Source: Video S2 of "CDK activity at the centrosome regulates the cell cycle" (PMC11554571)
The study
The authors use living fission yeast (Schizosaccharomyces pombe) to ask what the hydrophobic patch, a substrate docking site on cyclins, does in S-phase and mitotic cyclins, including in their localization to the spindle pole body (SPB, the yeast centrosome equivalent).

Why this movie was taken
It follows the S-phase cyclin Cig2 carrying a mutated hydrophobic patch (HPM: M168A, L172A, W175A), tagged with mNeonGreen at its own locus, in cells lacking cig1 and with cdc13 transcription repressed by thiamine. Cells were arrested in G1 by nitrogen starvation, released, and imaged on agar pads at 32°C. Left panel: Cig2(HPM)-mNeonGreen. Right panel: Sid4-mRFP, an SPB marker whose signal is close to background in these time-lapses. Both are in greyscale. The printed clock runs from 92 to 352, about 10 per frame; it fits minutes after release (imaging began 1.5 h after release and lasted 4.5 h), though no unit is printed. Scale bar length is not stated. Video S1 is probably the matching movie with unmutated Cig2.

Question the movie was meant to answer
Where is the mutant Cig2 in the cell over time after release from G1, and is it enriched at the SPB at any point?

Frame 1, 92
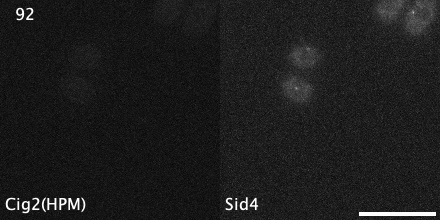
These small, rounded fission yeast cells are just leaving a G1 arrest, and they have little or no mutant Cig2 yet. Cig2 is the main S-phase cyclin: it binds the kinase Cdc2 (CDK1) and helps drive DNA replication. In other work, G1 cells keep Cig2-CDK low through APC/C-Ste9 destruction and the inhibitor Rum1, then MBF-driven transcription raises Cig2 at G1/S. The hydrophobic patch is a cyclin surface that docks partner proteins. The mitotic cyclin Cdc13 needs its patch to reach the SPB in G2, though Polo kinase can bring it there at mitosis without one (PMC7063568), and normal Cig2 is among the proteins seen at the SPB (PMC9457408). With cig1 deleted and cdc13 repressed, Cig2 is left as the main B-type cyclin, so the movie asks where it goes without a working patch.

At clock 92, the two neighbouring cells have the short, round form typical of nitrogen starvation; a second pair is only partly in view at the field's edge. Their Cig2(HPM) signal is a faint haze, with no nuclear concentration or spot, and could be largely autofluorescence. Sid4 marks a single small dot in each central cell, fainter in the upper one, and in one edge cell, consistent with one SPB each. Absence of Cig2 at the SPB means little yet, because there is hardly any Cig2 to recruit.

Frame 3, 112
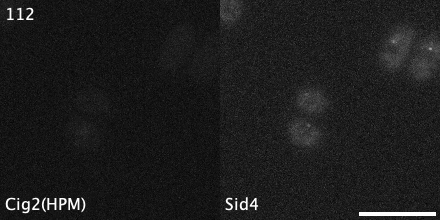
The lower cell of the central pair may be starting to accumulate mutant Cig2 in its nucleus. Its Cig2(HPM) signal, an even haze at clock 92 and 102, now has a slightly brighter, diffuse centre, too broad to be an SPB spot. This would fit MBF-driven *cig2* transcription beginning to outpace APC/C-Ste9 destruction as the cell nears G1/S, with nuclear import not needing the patch. The rise is small and seen in only one frame, so it needs confirming. Its neighbour and the two edge cells remain at the faint baseline, so any onset is not synchronous.

Sid4 still marks one SPB in the lower cell and a fainter speck in its upper neighbour. With the edge cells now fully in view, it marks one SPB in each of them too. This is consistent with no cell having separated its SPBs for mitosis. The edge cells are more oval than the central pair, so they may have left arrest at a different size or stage. No Cig2 focus matches a Sid4 dot, but Cig2 is still too scarce to test recruitment.

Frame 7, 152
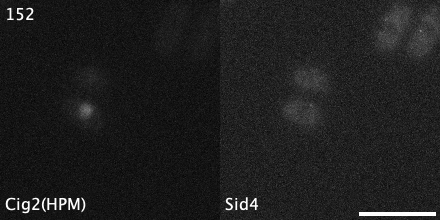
The lower cell of the central pair is now clearly accumulating mutant Cig2 in its nucleus, which confirms the tentative onset at clock 112. The signal creeps up until about clock 132, then climbs faster, more than doubling to a compact, bright nucleus at 152. This fits a G1/S switch: MBF-driven synthesis continues while rising CDK activity probably shuts off APC/C-Ste9 and Rum1. Replication itself is not visible here.

Cig2 is now abundant enough for a first test of SPB recruitment. Sid4 marks one faint dot at the rim of the Cig2-filled nucleus, as expected for an SPB at the nuclear envelope. The dot's position around the rim changes between frames, yet no Cig2 focus accompanies it. Nuclear accumulation therefore does not need an intact patch, although weak SPB binding could be hidden by the nuclear glow.

The upper neighbour shows a slight central rise from about 142, stronger at 152, while the edge cells stay at baseline. Both central cells have become more oval, consistent with resumed growth.

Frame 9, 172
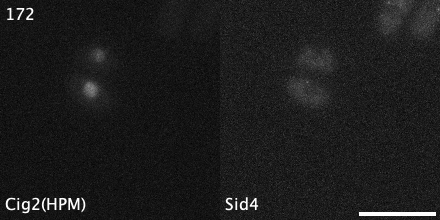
The upper central cell has now made the same switch as its neighbour, building up mutant Cig2 in its nucleus. Its slight rise at clock 152 becomes a small nuclear signal by 162 and a clear, still dimmer one by 172. This lag of a few tens of minutes suggests that each cell passes G1/S on its own schedule, probably when it has grown enough after starvation for synthesis to outpace Cig2 destruction. The edge cells stay at baseline, so they have probably not reached that point.

The lower cell's nucleus gains about another quarter in Cig2 and looks slightly larger, so its rise is slower than before, perhaps as synthesis and turnover approach balance. Its single Sid4 dot remains at the nuclear rim. At 162 the Cig2-filled nucleus is slightly drawn out toward that dot, but no discrete focus forms at 162 or 172. More Cig2 has therefore not produced clear SPB enrichment, though weak binding at the rim cannot be excluded. The upper cell cannot test this, because its SPB is not resolved. Neither central cell shows separated SPBs, so nothing indicates mitosis yet.

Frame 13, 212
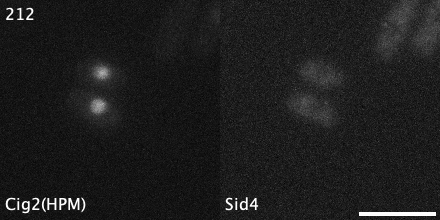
The two central cells have converged on similar nuclear levels of mutant Cig2: the early cell has passed its peak while its later neighbour catches up. The lower nucleus brightens sharply until about clock 192, holds near 202 and is about a quarter dimmer at 212, so my suggestion that it was already approaching balance at 172 was premature. In other work, Cig2-CDK restrains MBF and SCF-Pop1/Pop2 helps destroy Cig2, so feedback and turnover could set this ceiling. The upper nucleus climbs steadily throughout, which argues against bleaching alone dimming the lower one.

Near this peak, Cig2 still fills both nuclei diffusely. In the lower cell, a faint Sid4 dot lies at the nuclear rim at 202 and 212 without a discrete Cig2 focus, so there is still no clear SPB enrichment. The upper SPB remains unresolved.

All four cells have lengthened, showing sustained growth. The outermost edge cell starts to gain a faint, rounded Cig2 patch at 202 that is stronger at 212. This is probably its nucleus, so a third cell seems to be switching on about an hour and a half after the first. Its neighbour stays at baseline.

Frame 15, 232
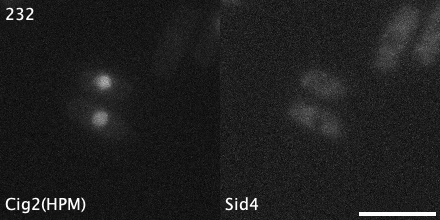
The two central cells have now crossed over. The lower, earlier cell is slowly losing nuclear mutant Cig2, while its later neighbour has peaked or nearly so. The lower nucleus dims by about a tenth from clock 212 to 232, extending its earlier decline. The upper one brightens to about 222, then holds and is now the brighter of the two. Probably Cig2 destruction has begun to exceed synthesis in the lower cell as MBF output falls, although bleaching may contribute. The gentle slope looks unlike abrupt, APC/C-driven loss at anaphase.

Cig2 remains diffuse in both nuclei, with no persistent focus. Sid4 gives no convincing SPB dot in either central cell now, so these frames add little to the recruitment test. The darker gap in the lower cell's Sid4 background coincides with its Cig2-filled nucleus, so it is probably nuclear exclusion of autofluorescence rather than a septum.

The outermost edge cell keeps accumulating: its Cig2 patch, brighter than at 212, now looks like a compact nucleus partly cut off by the field's edge, which confirms its late onset. Its neighbour stays at baseline until 222 and shows only a slight central rise at 232, which needs confirmation.

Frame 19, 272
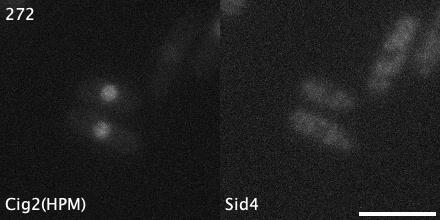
The two central cells keep growing as single-nucleus cells that still hold much of their mutant Cig2, so Cig2 loss is slow and neither shows signs of division. The upper nucleus loses about a quarter of its signal by 272, mostly after 242, and is then close to its neighbour. The lower one declines less, so its earlier fall is flattening. Synthesis probably still offsets much of the turnover, with dilution by growth and bleaching adding to the slow loss. In other work, Cdc13-CDK is the main trigger of mitosis, so Cdc13 depletion could explain why the cells lengthen without dividing.

Cig2 remains evenly nuclear, with no focus. At 242 Sid4 marks one clear dot at the rim of the lower nucleus, and Cig2 is not raised there. This adds one more frame without SPB enrichment, although the dot does not stay visible.

Both edge cells are now accumulating Cig2. The outermost one brightens until about 262 and then holds, reaching nearly half the central nuclei's level even though the field's edge cuts its nucleus. The inner one shows a faint, broad nuclear rise from 242 that creeps up through 272, over a darker gap in its Sid4 background. Four cells have thus switched on at different times, so release from arrest is far from synchronous.

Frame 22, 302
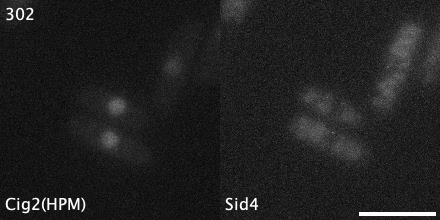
The inner edge cell is now clearly accumulating mutant Cig2 in its nucleus, and faster than before. Its broad haze gathers into a compact signal by about 292 and nearly doubles by 302, to about half the level of the central nuclei. This cell is longer than either central cell yet began its rise about two hours after the lower one, which weakens my earlier suggestion that reaching a sufficient size sets the timing. It may have left arrest late, or passed an earlier Cig2 wave before imaging began; the frames cannot tell.

Both central cells remain undivided, and their nuclei keep losing Cig2 only gently, consistent with slow net turnover plus some bleaching rather than mitotic destruction.

At 302 a small Sid4 speck lies at the rim of the lower nucleus, where an SPB should be. No Cig2 focus accompanies it, so even this late there is no visible enrichment, although the speck appears in only one frame. The outermost edge cell's nucleus is leaving the field, so its apparent dimming here cannot be read as Cig2 loss.

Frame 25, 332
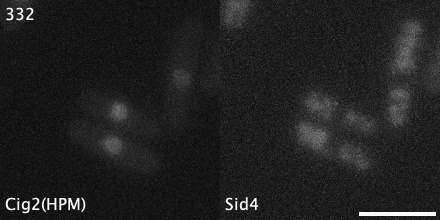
The inner edge cell holds only a modest nuclear pool of mutant Cig2: the signal distinct at clock 302 stays level and broad through 332, without the steep climb the central cells made. Synthesis there may be only slightly outpacing turnover, or the nucleus may lie partly out of focus, so calling this a full G1/S switch would be premature. The gap in its Sid4 background sharpens by 332 and coincides with the Cig2-marked nucleus, supporting nuclear exclusion of autofluorescence rather than a septum.

The central cells lengthen slightly and remain single-nucleus, and their Cig2 fades a little further without abrupt loss. In other work, cells lacking Cdc13 can re-replicate DNA without mitosis. Persistent Cig2 would be compatible with that, but DNA content is not visible here.

Sid4 gives only faint, isolated specks at nuclear rims: the lower cell's at 312, and the upper and inner edge cells' at 332. The lower nucleus is marginally brighter near its speck at 312. No discrete Cig2 focus forms at any of them, so Cig2 still reads as diffuse. Specks this weak make a poor recruitment test.

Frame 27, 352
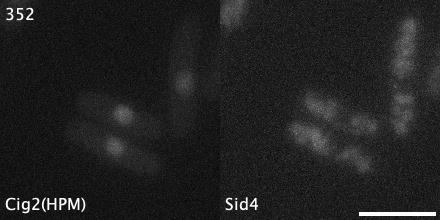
The inner edge cell offers a further test of SPB recruitment, and its mutant Cig2 again stays diffuse in the nucleus while its level edges up by about a fifth. A tiny Sid4 speck lies at the same side of this nucleus at clock 332, 342 and 352, where an SPB should sit at the nuclear envelope, and this persistence makes it a plausible SPB. No Cig2 focus accompanies it, and the weaker nuclear glow here should mask a focus less, although the low Cig2 level also limits sensitivity.

The central cells barely change: both remain elongated, undivided and single-nucleus, with Cig2 at most slightly dimmer. Through the last frame, then, the mutant cyclin accumulates and persists in nuclei without clear SPB enrichment. In the matching movie of unmutated Cig2, discrete Cig2 foci do sit on Sid4 dots at the nuclear rim in both cells. The contrast supports a patch requirement for recruitment, although weak or brief binding of the mutant could escape detection.

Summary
Cig2 is an S-phase cyclin that activates Cdc2. In other work, its level depends on MBF-driven synthesis opposed by APC/C- and SCF-mediated destruction. Here, small cells leaving G1 arrest begin with almost no mutant Cig2 (clock 92). The lower central cell shows a possible rise at 112 and clear nuclear accumulation by 152. Its upper neighbour begins at about 142 and is clear by 172. The lower cell peaks around 192–202 and the upper around 222–232, after which both decline slowly but keep roughly half of their peak nuclear Cig2, or slightly less, at 352. Turnover probably remains nearly balanced by synthesis, with bleaching and dilution adding to the decline. The outermost edge cell starts at about 202 and reaches nearly half the central level before its nucleus leaves the field. The inner edge cell builds a weaker pool from about 232–242, distinct by 302 and still edging up at 352. The two central cells and the inner edge cell elongate greatly, each with a single Cig2-marked nucleus and no visible mitosis or division. Cdc13 depletion probably explains this block. DNA replication itself was not visible.

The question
Mutant Cig2 is near background at first, then diffusely nuclear, and I saw no clear SPB enrichment at any point. Nuclear localization is certain, while absence from the SPB is less so. The best evidence is the lower central cell, where Sid4 marks a dot at the rim of a Cig2-rich nucleus at 152–172, 202–212, 242 and 302 without a discrete Cig2 focus. The inner edge cell adds a weaker test at 332–352. In a few frames (162, 202, 312) the lower nucleus is marginally brighter toward the dot, so weak residual binding is possible. The matching movie of unmutated Cig2 shows what enrichment looks like: discrete Cig2 foci on Sid4 dots, clearest at 132–152 in one cell and 282–302 in the other. Averaged over frames with a visible dot, the Cig2 excess there is about 10–13% of nuclear brightness for unmutated Cig2, against about 4% for the mutant in the lower central cell, little above other points on its rim. This supports a role for the patch, but it rests on very few cells, and Sid4 was rarely detectable in the upper central cell.

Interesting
1. Cig2 persists for about three hours in the lower central nucleus, falling by half in about two hours after its peak. One unmutated cell in the matching movie also declines gradually, in about 80–85 minutes per halving, so slow loss is not special to the mutant, though the mutation might slow it further. Persistence is clear; the cause is uncertain. Compare decay of mutant and unmutated Cig2 after cycloheximide, with and without Cdc13, correcting for bleaching.

2. The inner edge cell accumulates Cig2 about two hours after the lower central cell, despite being longer. Length alone therefore seems not to set timing, although an earlier wave before imaging is possible: in the matching movie, one cell loses most of its unmutated Cig2 and then raises it again after about 300 without dividing. Confidence is moderate, from only four cells. Image from release with an MBF reporter and a replication marker such as PCNA.

3. Elongating cells keep one Cig2-filled nucleus without dividing, and the central nuclei seem to enlarge moderately. They could be held in G2 or re-replicating DNA. The lack of division is clear; re-replication is speculative. Measure nuclear volume with an envelope marker, and DNA content by flow cytometry.

